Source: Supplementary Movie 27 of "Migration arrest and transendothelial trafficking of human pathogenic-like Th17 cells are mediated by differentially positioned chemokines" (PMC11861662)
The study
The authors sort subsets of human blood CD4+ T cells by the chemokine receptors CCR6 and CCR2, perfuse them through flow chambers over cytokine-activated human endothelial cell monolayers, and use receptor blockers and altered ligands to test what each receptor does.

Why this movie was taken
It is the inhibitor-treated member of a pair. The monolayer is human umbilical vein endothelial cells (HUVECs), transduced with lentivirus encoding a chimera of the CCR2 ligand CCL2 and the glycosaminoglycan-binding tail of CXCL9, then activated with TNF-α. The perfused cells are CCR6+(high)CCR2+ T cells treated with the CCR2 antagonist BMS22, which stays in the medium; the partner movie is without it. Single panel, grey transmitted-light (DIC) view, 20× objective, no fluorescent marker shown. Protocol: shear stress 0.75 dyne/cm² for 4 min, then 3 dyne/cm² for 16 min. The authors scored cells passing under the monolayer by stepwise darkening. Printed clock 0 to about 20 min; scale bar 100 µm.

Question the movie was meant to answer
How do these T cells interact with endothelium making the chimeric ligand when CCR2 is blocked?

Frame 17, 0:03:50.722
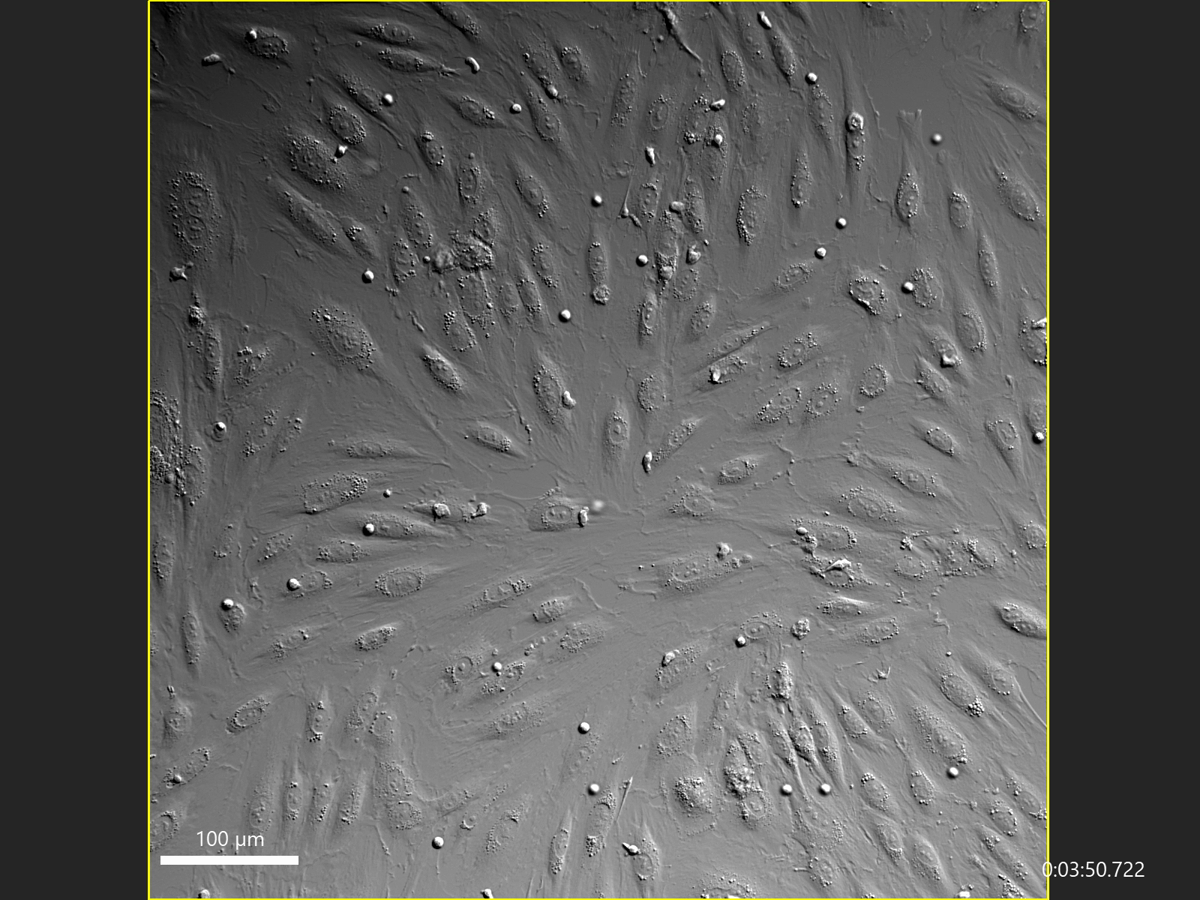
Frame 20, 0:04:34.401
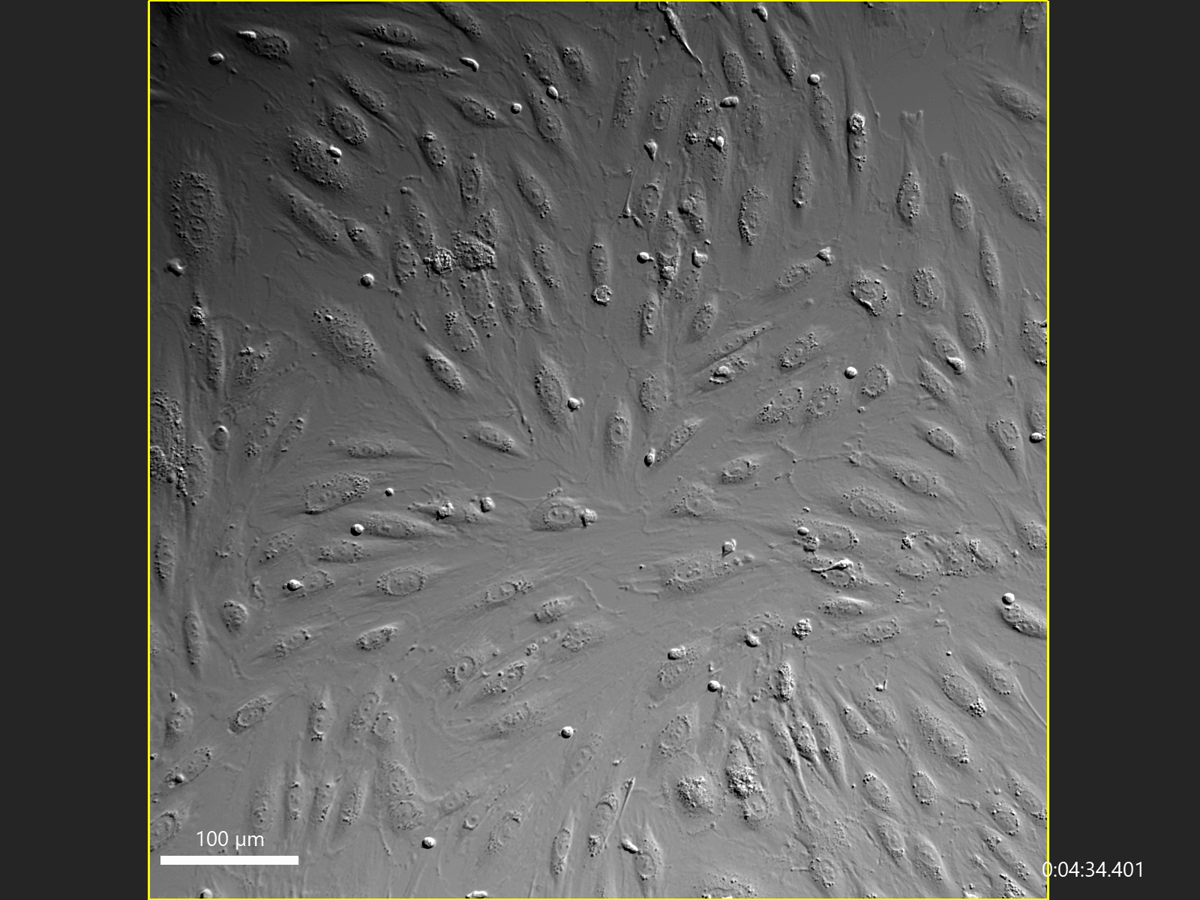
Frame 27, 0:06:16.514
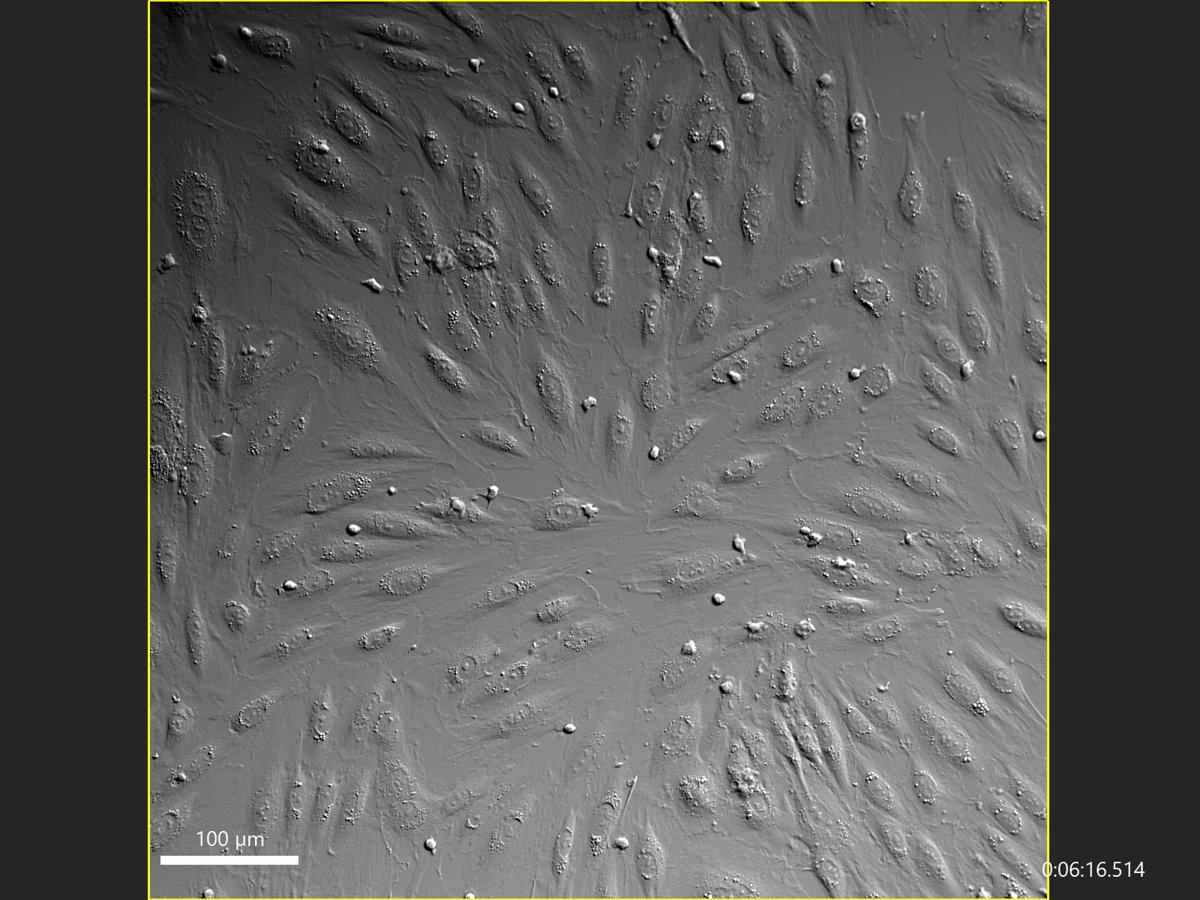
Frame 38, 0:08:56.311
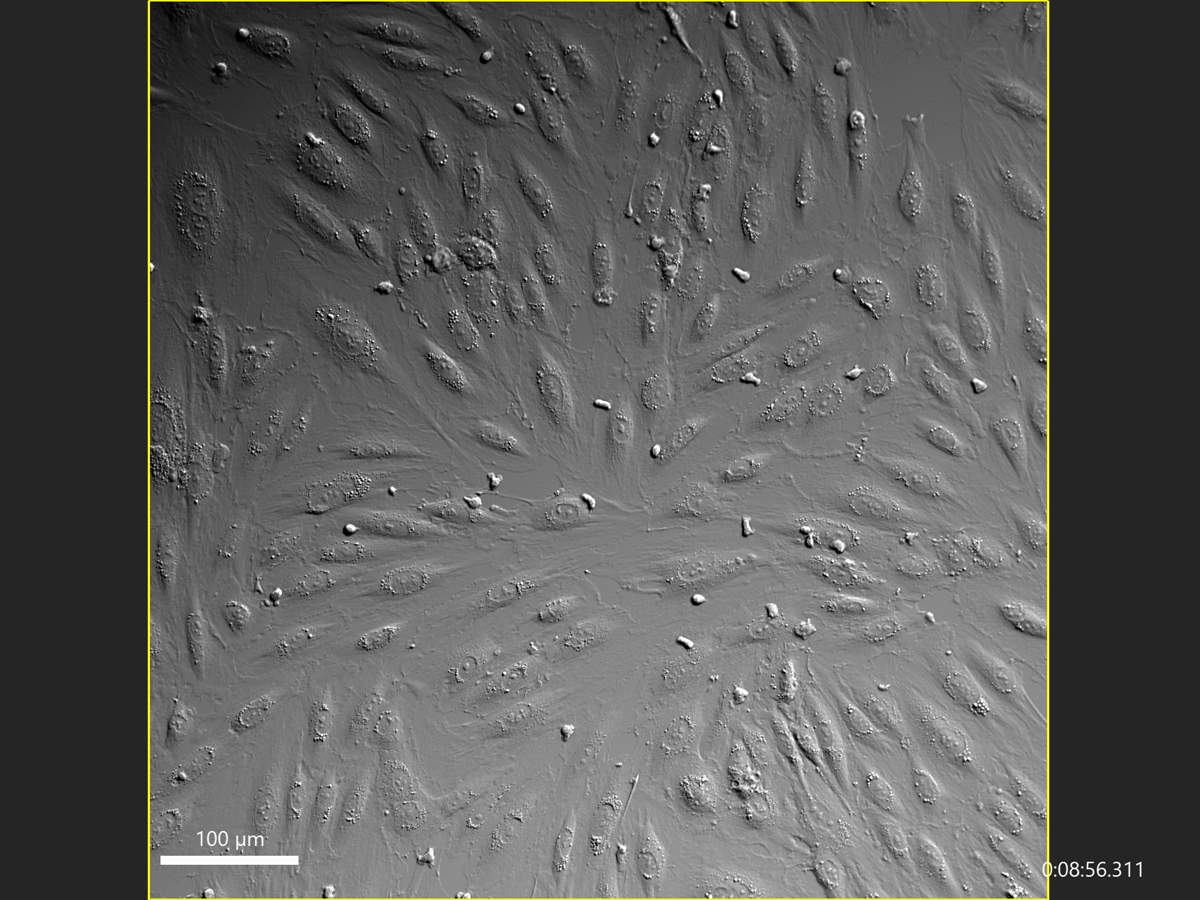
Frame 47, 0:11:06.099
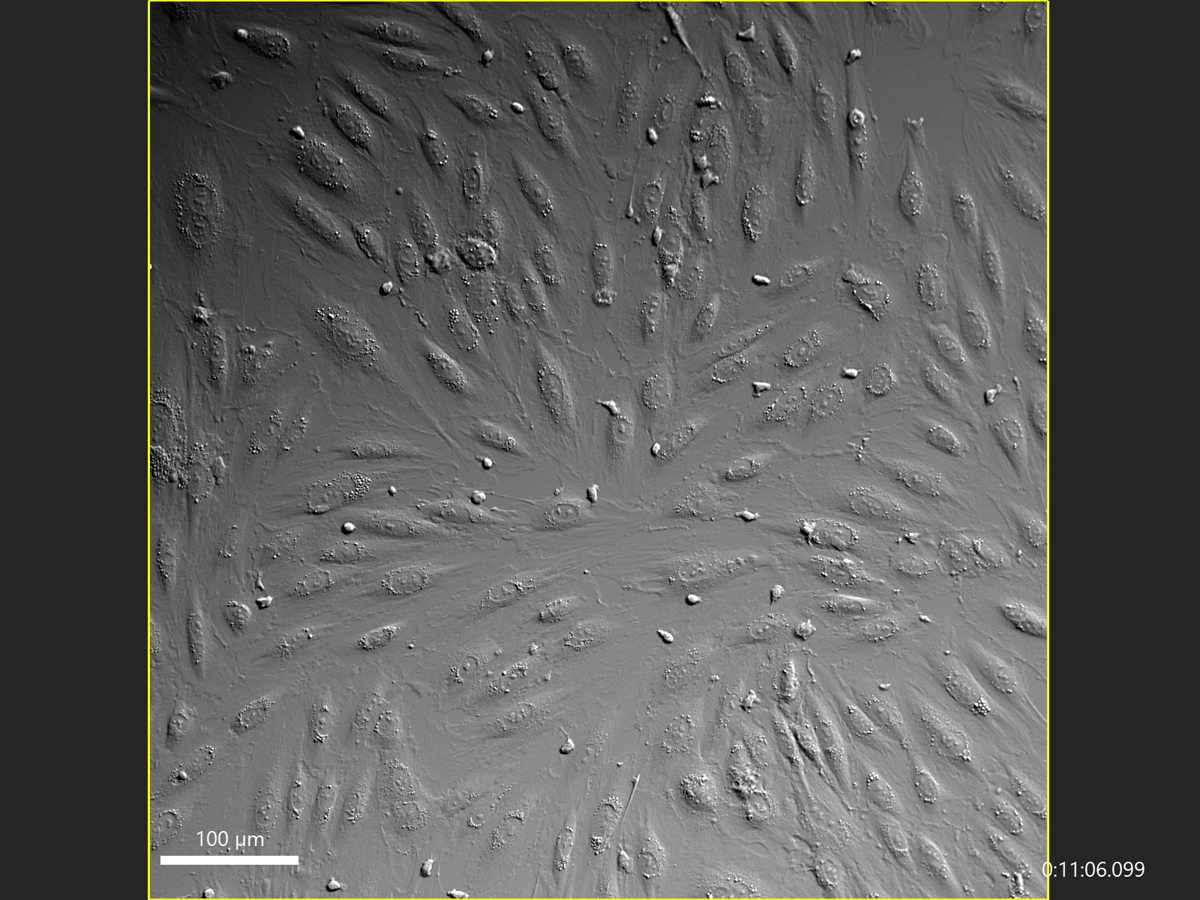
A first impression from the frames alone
Late crossings come from T cells that sat in one place for many minutes, not from the active crawlers. In the close-up panels the cell at the HUVEC's lower end stays within a few micrometres of one spot from about 2:10 until it greys from about 12:48, then is under by about 14:45. The round cell near the top stays put from about 3:51 to about 18:10 and then greys by about 19:40. The cell left of centre is parked from about 10:52 to 17:41 before going under by about 19:24. Meanwhile several crawlers sample new borders and stay bright. The usual scheme has T cells crawl to a permissive site and cross (established). Here the wait seems to happen at the site, so the slow step with CCR2 blocked may be building a local signal or opening a junction, not finding one (inference). This sharpens the notes' open question of finding versus opening. The sample is three cells, and identity between sampled frames is assumed.

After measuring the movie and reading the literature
Some T cells stay parked before crossing late
Three of the five late-crossing T cells in this movie sat almost still for 6-8 minutes before slipping under the vessel lining, but one late crosser was moving at ordinary speed, other parked cells never crossed, and a link to the blocked receptor is untested.

What cannot be decided comes first. Junctions are unlabelled, the moment of crossing was judged by eye without blinding, and the other blocked movie (Movie 15) could not be scored. Finding versus opening, and any role of CCR2, are therefore untested.

The claim was that late crossings come from T cells that wait in one place, not from crawlers. I stabilised the field and tracked bound cells. The three named cells are real and each is one continuous cell. Before the first grey lobe they had stayed within 7 µm for 8.5, 7.1 and 6.3 min and moved at 0.7-0.9 µm/min, while neighbours moved at a median of 3-4 µm/min. One of them had first crawled in from up to 44 µm away.

Counting all scored crossers weakens the contrast. Three of five late crossers, and four of seven in all, were nearly still. Late cell 79 was slow (1.56 µm/min, crossing incomplete). Late cell 41 moved at an ordinary 3.0 µm/min, and early cell 75 at 5.7 µm/min. As a group crossers were slower than time-matched cells (mean rank 0.23, indicative p=0.006). Parking did not guarantee crossing: 5 of 25 non-crossers had been parked at least 5 min at frame 54, and two of these sat more than 12 min to the end.

In other movies strict parking was seen in 0 of 7 crossers without chimera or blocker (Movie 5; dwell 2.9-6.8 min, speeds 1.2-2.9 µm/min) and 1 of 4 on chimera without blocker (Movie 26). Parking is thus not unique to blockade, but it may be commoner with it. These are single fields whose overall motility also differs, so the comparison cannot carry a CCR2 claim.

The parked cells are not idle: grey lamellae or patches appear and fade beside all or part of them minutes before they go under. This could be probing or slow insertion (inference), and it blurs where waiting ends and crossing begins.

Fig. 7c, the figure for this experiment, gives only counts and ratios, and the text and peer-review passages read contain no dwell or track data. Figs 1-6 and 8 were not opened. The nearest paper opened, PMC8121105, already describes CD4 T cells crawling, probing and crossing under flow; PMC6527389 measured arrest-to-crossing time on HUVECs. What remains new is the dwell values in this condition. I judge it real but ordinary, with an over-drawn contrast.

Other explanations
1. CCR2 blockade makes opening, not finding, the slow step: about 12%. For: strict parking 4 of 7 here against 0 of 7 (Movie 5) and 1 of 4 (Movie 26). Against: one field per condition, dwell ranges overlap with Movie 5, Movie 26 has an equally parked crosser, and non-crossers in Movie 26 also moved faster (4.5-5.9 against 3.1-3.8 µm/min), so overall motility differs between fields.
2. Onset misread: the parked cell has already inserted a process, so the stop is slow crossing. About 30%, compatible with the best reading. For: grey patches minutes before the scored onset; grey rim early around Movie 26 cell 144. Against: in cells 6 and 31 the patches fade and the body stays bright.
3. Selection: late crossers have had longer to stay put. About 40% contribution, compatible with the best reading. Against: time-matched non-crossers moved more.
4. Different cells in turn at one position: excluded for the three named cells.
5. Drift, defocus or repeated frames: excluded as the cause.

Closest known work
Nearest opened: PMC8121105 (by keyword). CD4 T cells on mouse brain endothelium under flow crawl to permissive sites; crawling distance before diapedesis and diapedesis duration are tracked, and a probing stage with protrusions into endothelium is described. Same: crawl/stop/probe/cross. Differs: mouse brain endothelium, no CCR2 block.
PMC6527389 (opened): human CD4 T cells on HUVEC, time from arrest to transmigration; upstream crawlers cross faster, LFA-1 block slows crossing. Differs: no final-site dwell in the passages read.
PMC9582530 (opened): chemokine-driven TEM after crawling to near a junction, against slower TCR-driven TEM. Differs: antigen-driven.
PMC5113696 (not in the open collection; only its title seen in a reference list): post-arrest stalling rather than crawling favours CD8 over CD4 T-cell migration.
PMC4657048, PMC5869018: titles/abstracts only.
Left as new: only the dwell and speed values for these human CCR6+CCR2+ cells with BMS22 on chimera-making HUVECs.

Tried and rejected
Wrong first pick for the round cell near the top (track 67 stays bright; the right one is track 6). Automatic selection in Movie 15 swamped by HUVEC debris. Movie 5 crossers were chosen as the clearest; ambiguous ones (53, 72, 78, 105, 110) were left out, and controls there number only 5-11. The Movie 5 crop for cell 85 lost the cell because it moved. 'Parking predicts crossing' rejected: cells 73 and 77 sat >12 min. My earlier use of cell 79 as a crawling counterexample is withdrawn: it stayed within 7 µm for 4.4 min. My earlier '2 of 3 movies' repeat is withdrawn, since strict parking is 0 of 7 in Movie 5.

